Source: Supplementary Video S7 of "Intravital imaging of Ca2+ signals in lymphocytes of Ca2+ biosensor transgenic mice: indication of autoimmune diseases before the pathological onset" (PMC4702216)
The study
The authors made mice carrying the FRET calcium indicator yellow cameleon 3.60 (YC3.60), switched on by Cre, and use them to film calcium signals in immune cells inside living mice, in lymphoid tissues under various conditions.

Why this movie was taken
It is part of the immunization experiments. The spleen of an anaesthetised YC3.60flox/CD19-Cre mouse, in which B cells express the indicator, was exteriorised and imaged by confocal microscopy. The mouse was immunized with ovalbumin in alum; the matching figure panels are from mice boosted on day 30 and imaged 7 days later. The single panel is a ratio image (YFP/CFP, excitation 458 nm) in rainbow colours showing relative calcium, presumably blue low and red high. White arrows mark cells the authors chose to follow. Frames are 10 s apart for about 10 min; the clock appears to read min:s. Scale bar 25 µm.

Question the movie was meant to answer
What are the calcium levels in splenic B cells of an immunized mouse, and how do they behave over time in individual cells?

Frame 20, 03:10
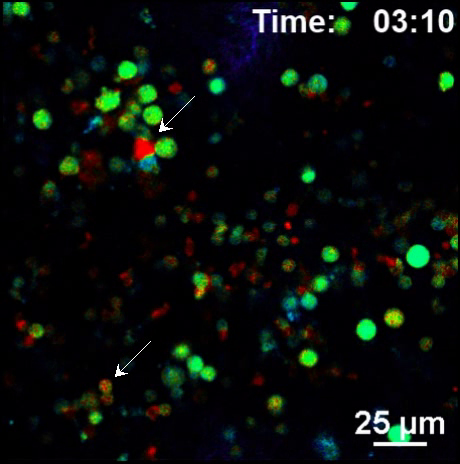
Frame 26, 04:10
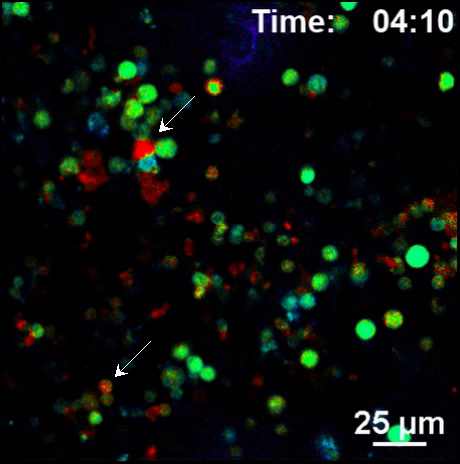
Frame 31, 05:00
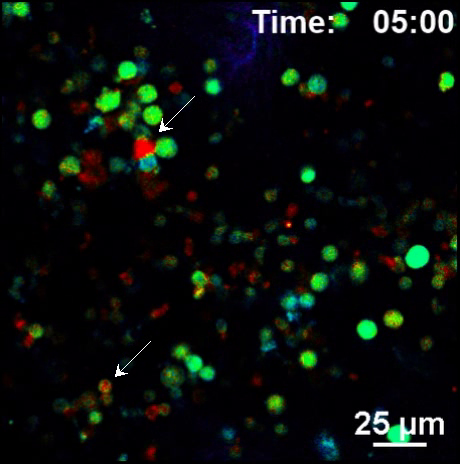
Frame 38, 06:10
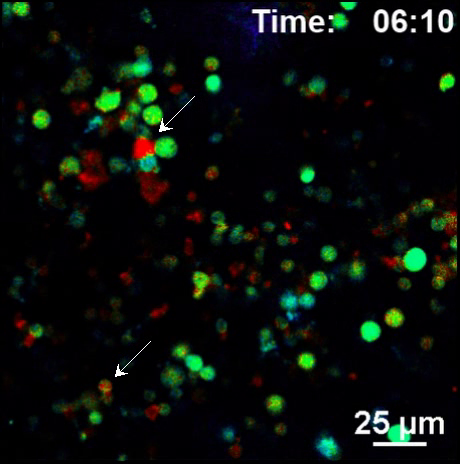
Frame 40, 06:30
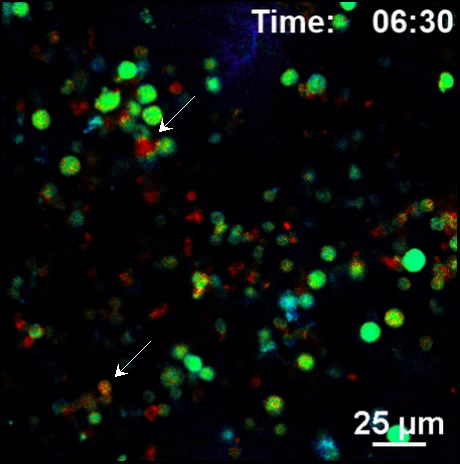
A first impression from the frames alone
One stationary B cell fires three separate, very brief calcium transients. Frames show: a high-ratio rim around a lower core at 5:40 and 8:00, with the earlier notes adding 2:40, each near resting in the following sample and without displacement. Intervals are about 180 and 140 s. Established: IP3-driven ER release and refilling can recur while receptor input persists. Inference: this is a repeated responder, perhaps held at an antigen or stromal contact, in a field where other cells mostly fire once or never. With 10 s sampling, more events could be missed and three events do not make a rhythm. The rim is probably core clipping.

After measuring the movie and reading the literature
One spleen B cell briefly fires three times
In the spleen of an immunised mouse, one B cell that stays in place shows three separate calcium-ratio jumps, each lasting less than 20 seconds, over about ten minutes; the same paper already plots B cells firing repeatedly like this in other conditions.

The observation holds for one cell in one movie. The cell at the top of the upper-left cluster jumps to a higher displayed YFP/CFP ratio in three single frames, 17, 35 and 49 (2:40, 5:40, 8:00), and is at rest in the readable frames beside them. In its outer ring the hue rests at 130 with SD 2.6 and falls to 95, 82 and 86, which is 14 to 19 SD. Position is stable to about 0.3 px, area barely changes, and every angular sector reddens. In eight of 62 frames breathing moves the slice off the cell; those look quite different and none is an event. The green core inside a red rim fits clipping: most central pixels are saturated at rest, so the true amplitude is hidden.

The decisive test, opposite CFP and YFP change, cannot be run on a ratio-only video. Brightness as a stand-in failed: it falls 6% here but is level or rises in other accepted events.

A whole-cell search finds six events: this cell three times and three others once each, two of them arrowed by the authors; the reversed search finds none. When I added false events, a rise of this size was recoverable in only 36 of 64 large objects, so 'others fire once or never' is only partly tested. Given six events, the chance that any of 36 to 53 equal cells gets three is 0.014 to 0.007.

The interpretation is therefore partly supported. A repeatedly firing cell is the best reading, about 0.88. Antigen or stromal contact and store refilling are untested: no antigen, stroma or drug is shown. Two intervals, 180 and 140 s, make no rhythm, and 10 s sampling would miss events; brief ones filmed at 2 s in Video S6 last about 4-10 s.

Repeaters appear in two of four other movies (S2, S8); I found none in S6 or S3. The paper itself plots them: a cell firing twice in 40 s in unimmunised spleen with opposite CFP and YFP (Fig. 2b), a Peyer's patch cell about five times (Fig. 3b) and a CD22-/- cell five times in 5 min (Fig. 6b). I recovered the last independently from S8 at matching times, which validates reading hue as ratio. For this movie the text says some B cells showed temporal fluxes; Fig. 5e plots four other cells, and Supplementary Fig. S4 has only stills and dot plots. A later lymph-node study (PMC8060033) reports fluctuating B-cell calcium with repeated contacts.

What is left is one unplotted repeater in a boosted spleen: ordinary in kind.

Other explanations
(1) Slice shift or breathing: contradicted; shifted frames look different (cell dim, blue neighbour appears) and events occur with an unchanged outline. About 0.03. (2) Channel misregistration or motion within the scan: would give opposite colours on opposite sides; all sectors redden. About 0.02. (3) Clipping or detector fluctuation: clipping hides ratio in the core but cannot by itself redden the rim in three frames while neighbours stay constant. About 0.03. (4) Another high-ratio cell passing over for one frame: same outline and centroid three times makes this unlikely. About 0.04. (5) Real events, but clustered in one cell by chance: simulated chance that any cell gets at least 3 of 6 events is 0.014 with the 36 cells where a 50-degree event is detectable and 0.007 with the 53 where a 100-degree event is. This assumes equal rates, and the cell was chosen after the fact.

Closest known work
PMC4702216 (opened): same reporter and same brief transients; repeaters plotted in unimmunised spleen, Peyer's patch and CD22-/- spleen. Left as new: one unmarked, unplotted repeater in the boosted spleen. PMC8060033 (opened, passages only): TN-XXL B cells in immunised lymph nodes, fluctuating calcium with repeated FDC contacts, transient peaks shorter than 1 min; differs in organ, sensor, moving cells with gradual rises and labelled contacts. PMC5747518 (not opened, abstract): intermittent spontaneous calcium signals in T cells. PMC2917103 (not opened, abstract): calcium oscillations in several cell types are random spike sequences. The source paper's ref. 15 was not opened and is cited only as described there.

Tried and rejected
Rejected as causes: drift, duplicate frames, slice shift, channel offset. Brightness as a donor/acceptor stand-in failed. The first cell-average detector missed the target because its segment (667 px) merged the neighbour and exceeded the size limit, and gave 12 falls against 11 reversed, so it is not used. With a 25-px limit the pixel-cluster search gave 39 against 14 reversed; only the >=150 px events (6 against 0) are counted. The search at stricter settings found nothing in S2 although the trace shows two events, so that null is not evidence. S8 groups at (101,453) and (419,425) lie at the edge or by the scale bar, and (421,242) is noisy; none is counted. The S3 search found no repeater; it uses fixed positions and could lose moving cells, and I did not show that the Fig. 3b cells lie in this field.

